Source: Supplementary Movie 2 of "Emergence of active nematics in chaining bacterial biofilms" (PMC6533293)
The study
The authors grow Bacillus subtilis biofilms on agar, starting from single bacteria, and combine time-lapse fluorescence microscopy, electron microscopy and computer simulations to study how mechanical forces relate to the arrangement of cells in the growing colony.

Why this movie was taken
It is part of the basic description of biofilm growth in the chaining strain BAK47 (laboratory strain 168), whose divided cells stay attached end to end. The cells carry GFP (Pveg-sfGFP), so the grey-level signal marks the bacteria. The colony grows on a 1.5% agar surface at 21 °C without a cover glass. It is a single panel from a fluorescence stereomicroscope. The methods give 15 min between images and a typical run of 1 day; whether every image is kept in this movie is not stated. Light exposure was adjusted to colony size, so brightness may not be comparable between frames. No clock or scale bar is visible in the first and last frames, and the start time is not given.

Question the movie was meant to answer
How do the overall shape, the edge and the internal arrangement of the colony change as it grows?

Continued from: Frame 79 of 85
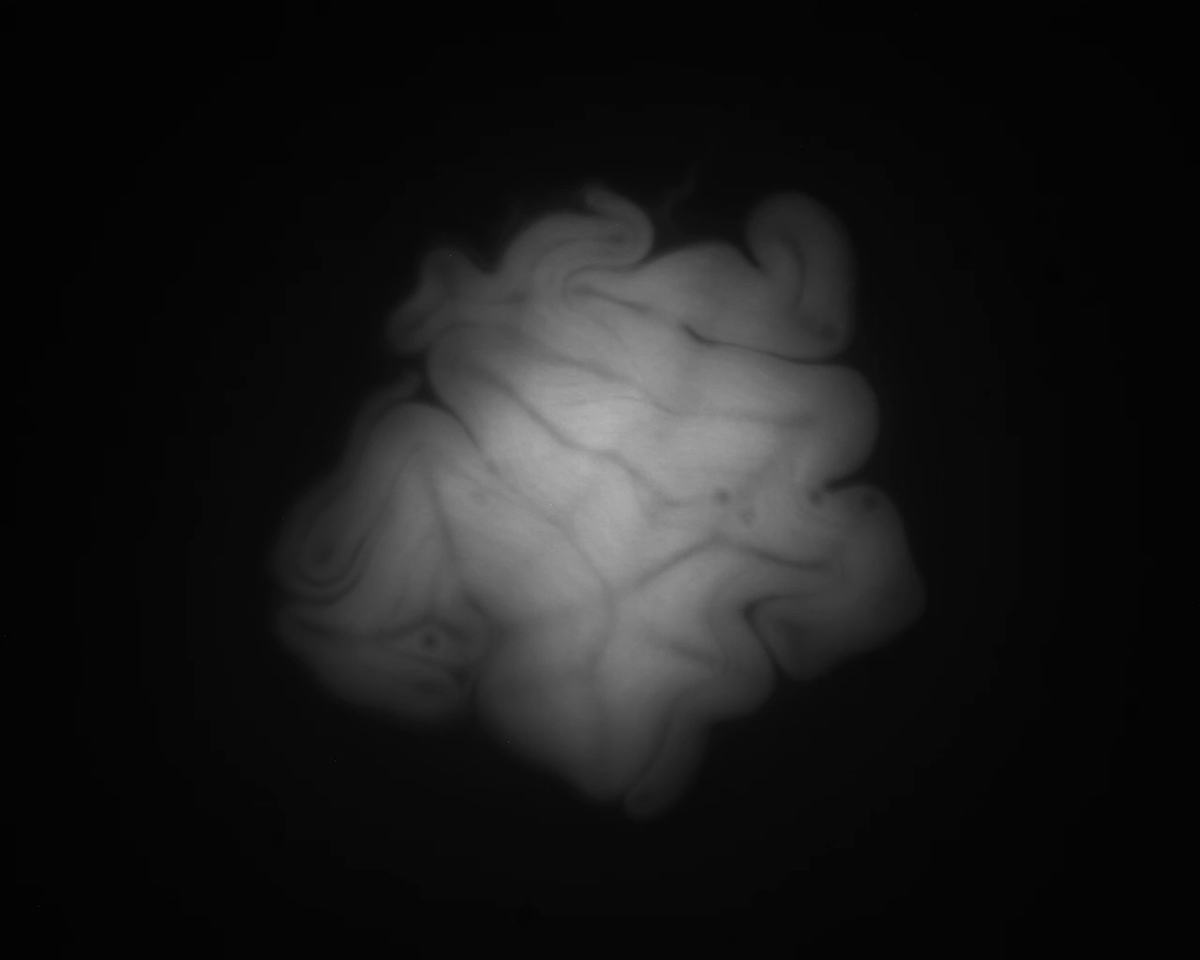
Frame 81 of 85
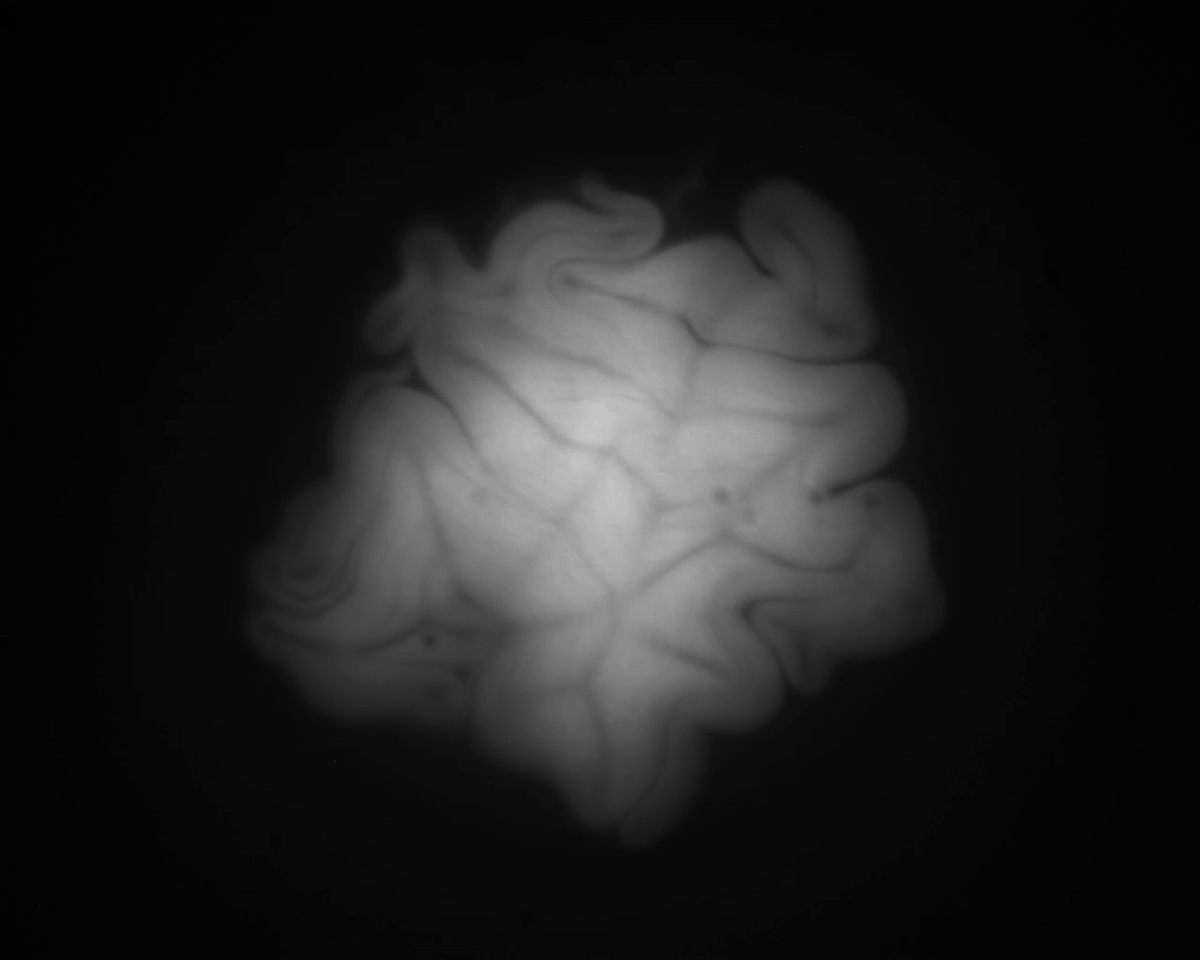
Compression inside the colony is now splitting its aligned bundles into a connected network of domains. The smooth seam in the lowest lobe kinks and gains a side branch, another crease links the central junction to the flank with nested loops, and a short crease bridges two older seams below the upper lobes. These lines strengthen over both intervals, before most of the brightening, so exposure alone does not explain them. Chains probably bend sharply or tilt upward where domains meet; height is still unmeasured.

The colony widens by another 6% or so, hence internal folding has not replaced spreading. The nested loops move outward and flatten, and the hairpin-side lobes extend around their cleft, drawing it into a longer, narrower slit. Bundles slide past the fixed blemishes without being deflected, as they would not if these were anchors in the agar.

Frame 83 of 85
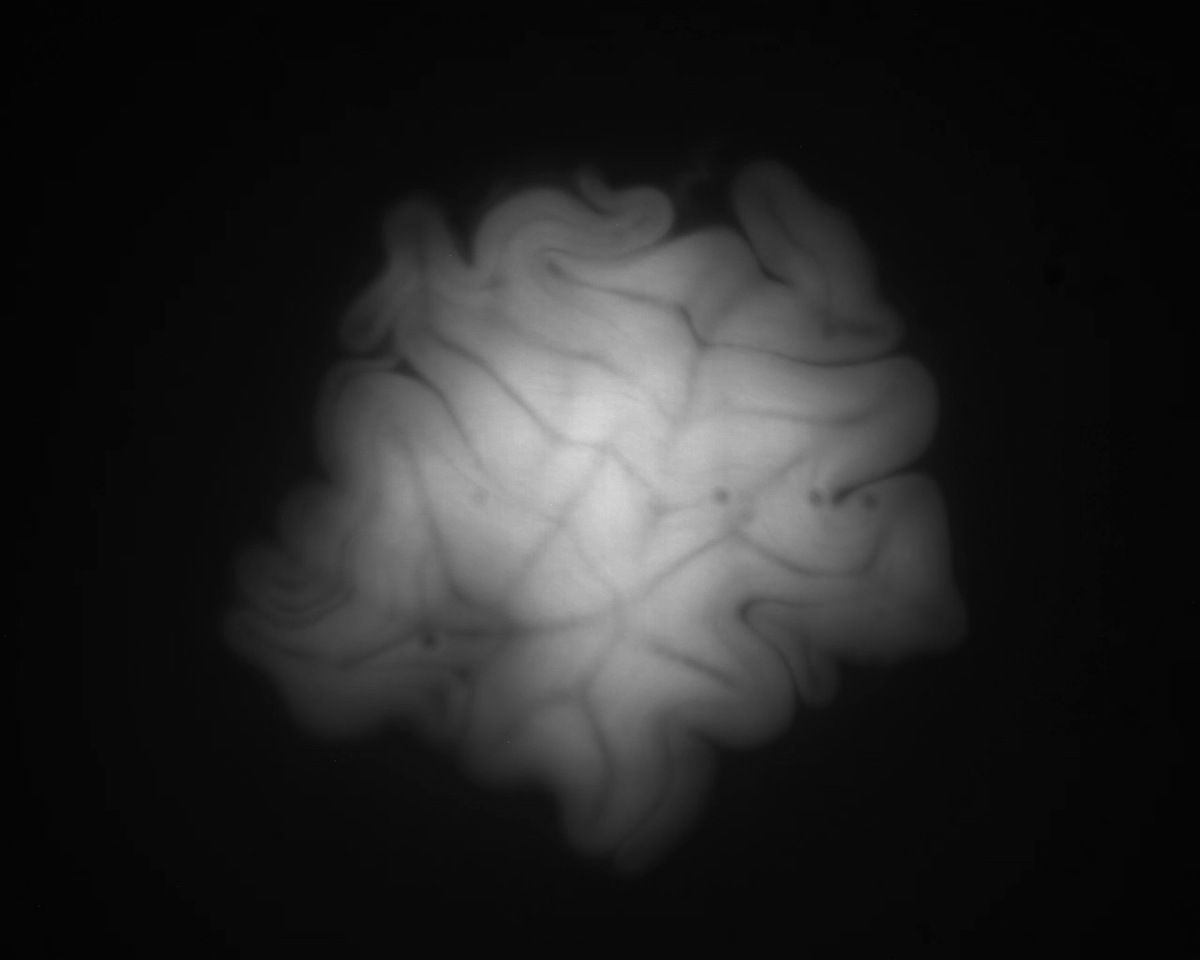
The colony's core is being divided further as elongating chains stay compressed between outward-moving lobes. A faint crease running from the central junction toward the lower flank strengthens into a straight, continuous line, crossing another to outline a diamond-shaped domain in the middle. Chains probably meet at mismatched angles along its sides, though individual cells cannot be resolved and some added clarity may come from brighter exposure.

The rim buckles as well. The nested-loop flank, smooth before, notches into two bulges, and the lowest lobe's side develops a shoulder set off from its advancing tip. Bundles there probably extend unevenly against agar drag. The colony widens by about 5–6% in two small steps. Structures near the rim move farther than the central junctions, as growth spread through the colony would produce, but the inner half stretches proportionally less, by about 1.5% per frame.

On the hairpin side, the cleft's inner end moves outward and separates from the fixed blemish it had overlapped, which shows that tissue well behind the rim is still being carried outward.

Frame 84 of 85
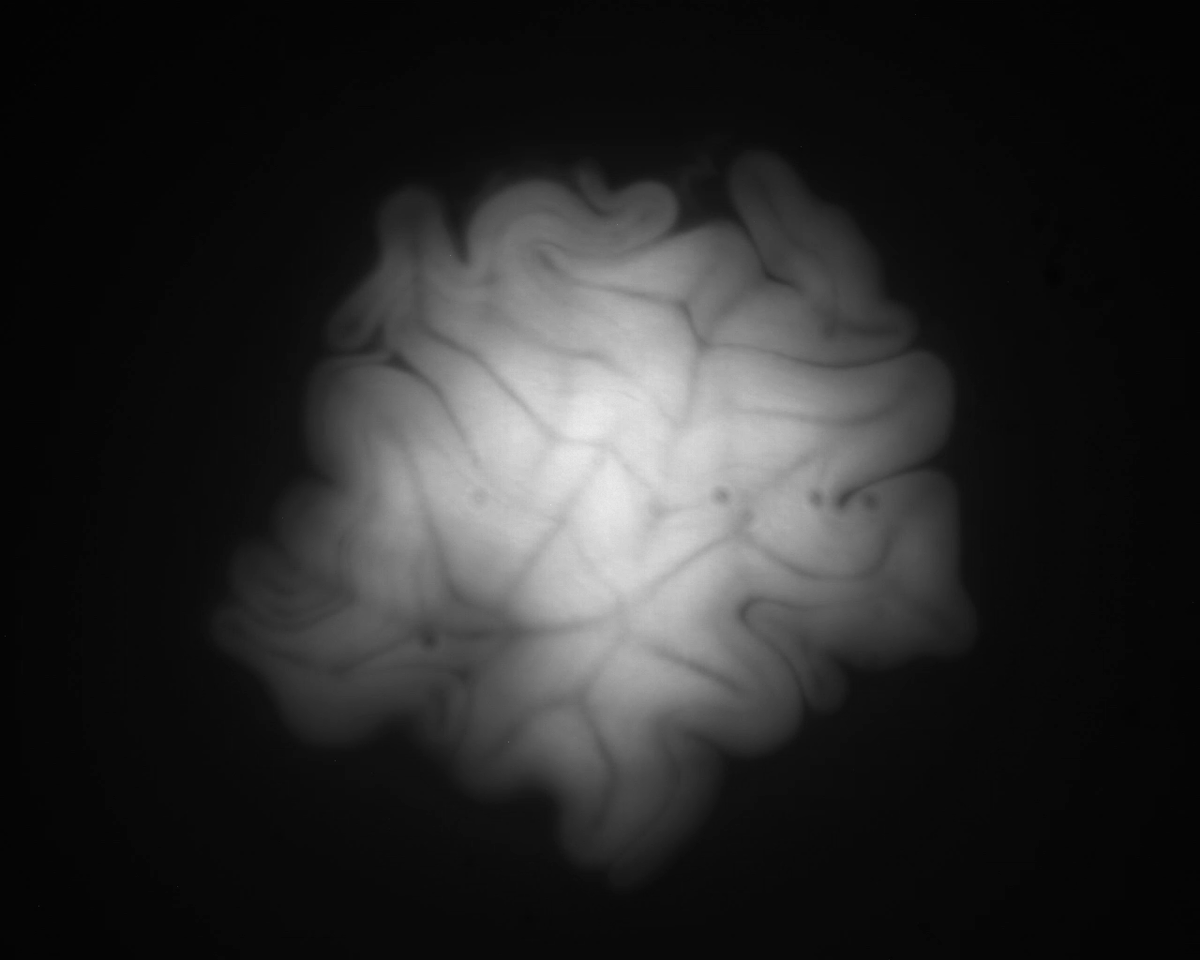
The colony keeps expanding through its depth, but not as a uniformly stretched sheet. It widens by roughly 2–2.5%, and the inner end of the hairpin-side cleft, well behind the rim, slides outward past the fixed blemishes. Growth confined to the rim would have left that cleft where it was. The inner half, however, stretches by only about 1.7%, less than the folds near the rim.

This step is near those around frame 42 but smaller than the roughly 3.4% reached around frames 62–64, so spreading has slowed since its fastest phase. If frames are 15 min apart, the covered area would double in roughly 4 h, plausible for this species at 21 °C; biomass could double faster if chains are also piling upward.

The crease network, including the central diamond, keeps its form without adding a clear new branch. One step's added length is evidently absorbed by outward movement and slight lobe lengthening, with refolding visible only over several steps. The brighter core probably reflects exposure, so it does not show thickening.

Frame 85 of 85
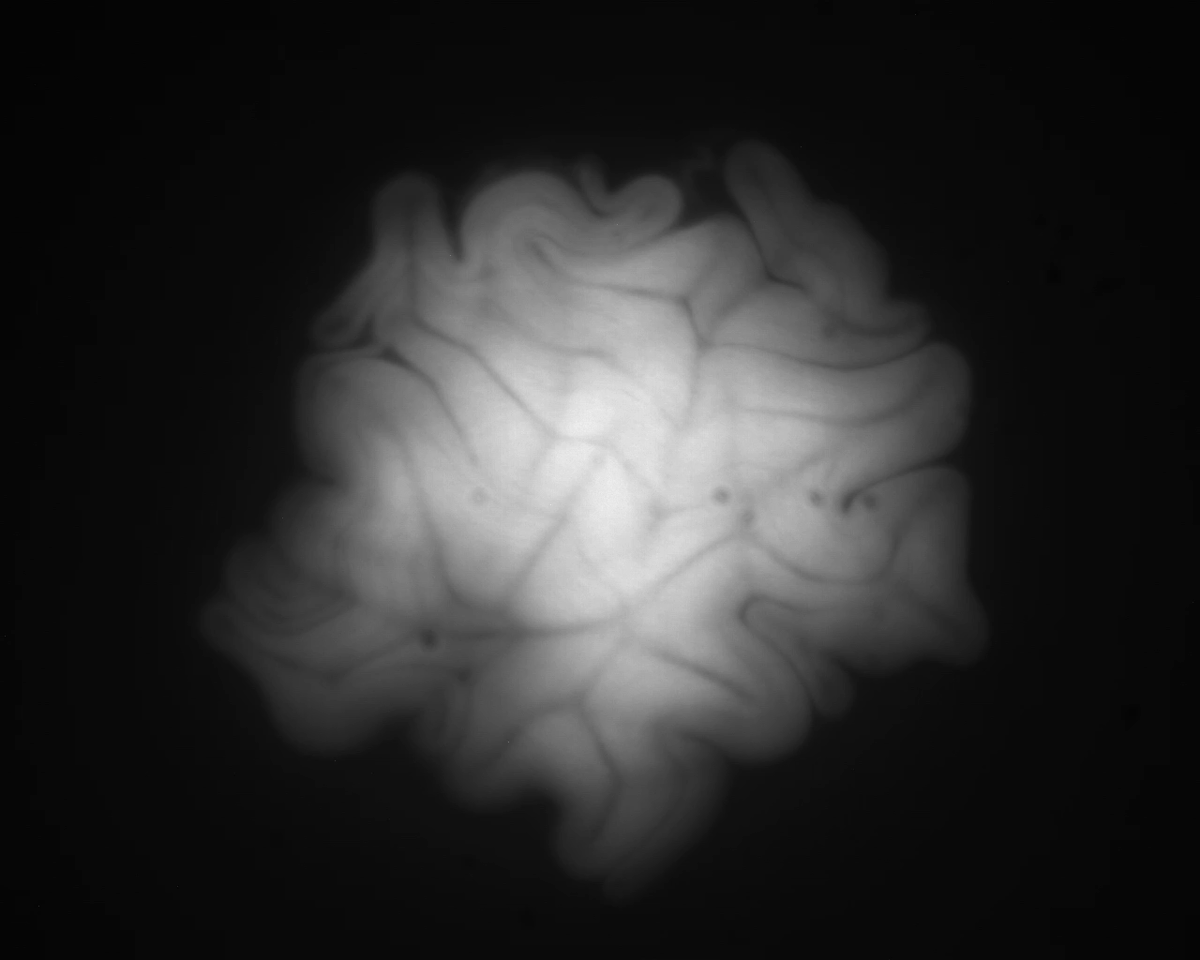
The colony is still expanding at the movie's end, so its chains are still elongating, though more slowly than at their fastest. It widens by about 2%, much as in the last step, with lobes advancing around the whole rim; around frames 62–64 each step gave more than 3%. The cleft on the hairpin side slips a little farther outward, and the small lobe beside the gap on the opposite upper flank lengthens.

Inner seam junctions below the collapsed stalk again move proportionally less than the rim. The packed interior may be growing more slowly, or some of its growth may go into compression or upward piling, which this view cannot measure.

The crease network gains no convincing new branch. Across the movie, a loose tangle has become a lobed mass of folded bundles divided by persistent creases. Chains still run parallel within domains and turn around most rounded lobes, as expected when joined cells elongate against drag and crowding and buckle together.

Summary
*Bacillus subtilis* chains elongate along their whole length while sister cells stay joined. Growth therefore compresses the chains against agar drag and neighbours, and they probably buckle as a result; force itself was not measured. Times assume every 15-min image was kept, counted from frame 1.

A loose tangle with outlying strands first tightened (0–2 h), then pushed out rounded, folded bundles (frames 19–30, 4.5–7 h). By frames 41–51 (10–12.5 h), aligned bundles were buckling again along their own length. The core bent into a broad S by frame 65 (16 h), kinked by frame 77 (19 h) and was divided by a crease network by frames 81–85 (20–21 h). The colony became about six- to sevenfold wider, covering roughly fortyfold more area. Its widening was uneven in time: under 1% per frame at first, about 2.5% by frames 32–41, a dip to under 2% after frame 42, a peak near 3.4% around frames 62–64, and about 2% at the end.

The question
The movie answers the question clearly for shape and edge, and partly for internal arrangement. The colony changes from an irregular tangle with loose strands (frame 1) to rounded, folded bundles (frame 30), then to a compact lobed mass (frames 51–85). Its edge becomes mostly continuous loops that lengthen, hook and press together; similar loops of aligned chains push colony edges outward in sliding *B. subtilis* (PMC4403855). Inside, chains run side by side and bend as groups (frames 42–65), then persistent creases divide them into domains (frames 77–85). Single cells, height and forces are not resolved, so buckling is inferred from shape, and piling or defects at creases remain unproven. The earliest, single-cell stage is not shown.

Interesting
1. Until about frame 62 the inner half widens about as fast as the whole colony, or faster; afterwards it falls behind, to about 1.5–2% per frame against 2–3% overall. The packed interior may be short of nutrients, or its chains may fold and pile upward instead of spreading. The lag is clear; the cause is open. A growth-rate reporter combined with confocal height maps could separate the two.

2. Folds coarsen: frame 1 has fine loops, while later lobes are much wider. Bundled chains may act as thicker, stiffer beams with longer buckling wavelengths. Coarsening is clear; the cause is a moderate-confidence guess. The authors' non-chaining colony, seen at an earlier and more magnified stage, spreads as pointed spikes of separate cells without folded loops, which fits a need for joined chains. Measuring fold wavelength against bundle width while varying agar stiffness would test the beam idea.

3. Creases sharpen, persist and join at junctions. They could be domain boundaries where chains tilt upward, or simply narrow gaps between pressed bundles. The authors' second chaining colony passes from folded loops to the same kind of network, then shows brighter, finely wrinkled ridges in its core, so upward piling is plausible. Persistence is clear, structure uncertain. Confocal height maps and electron microscopy of cells at creases would distinguish these.

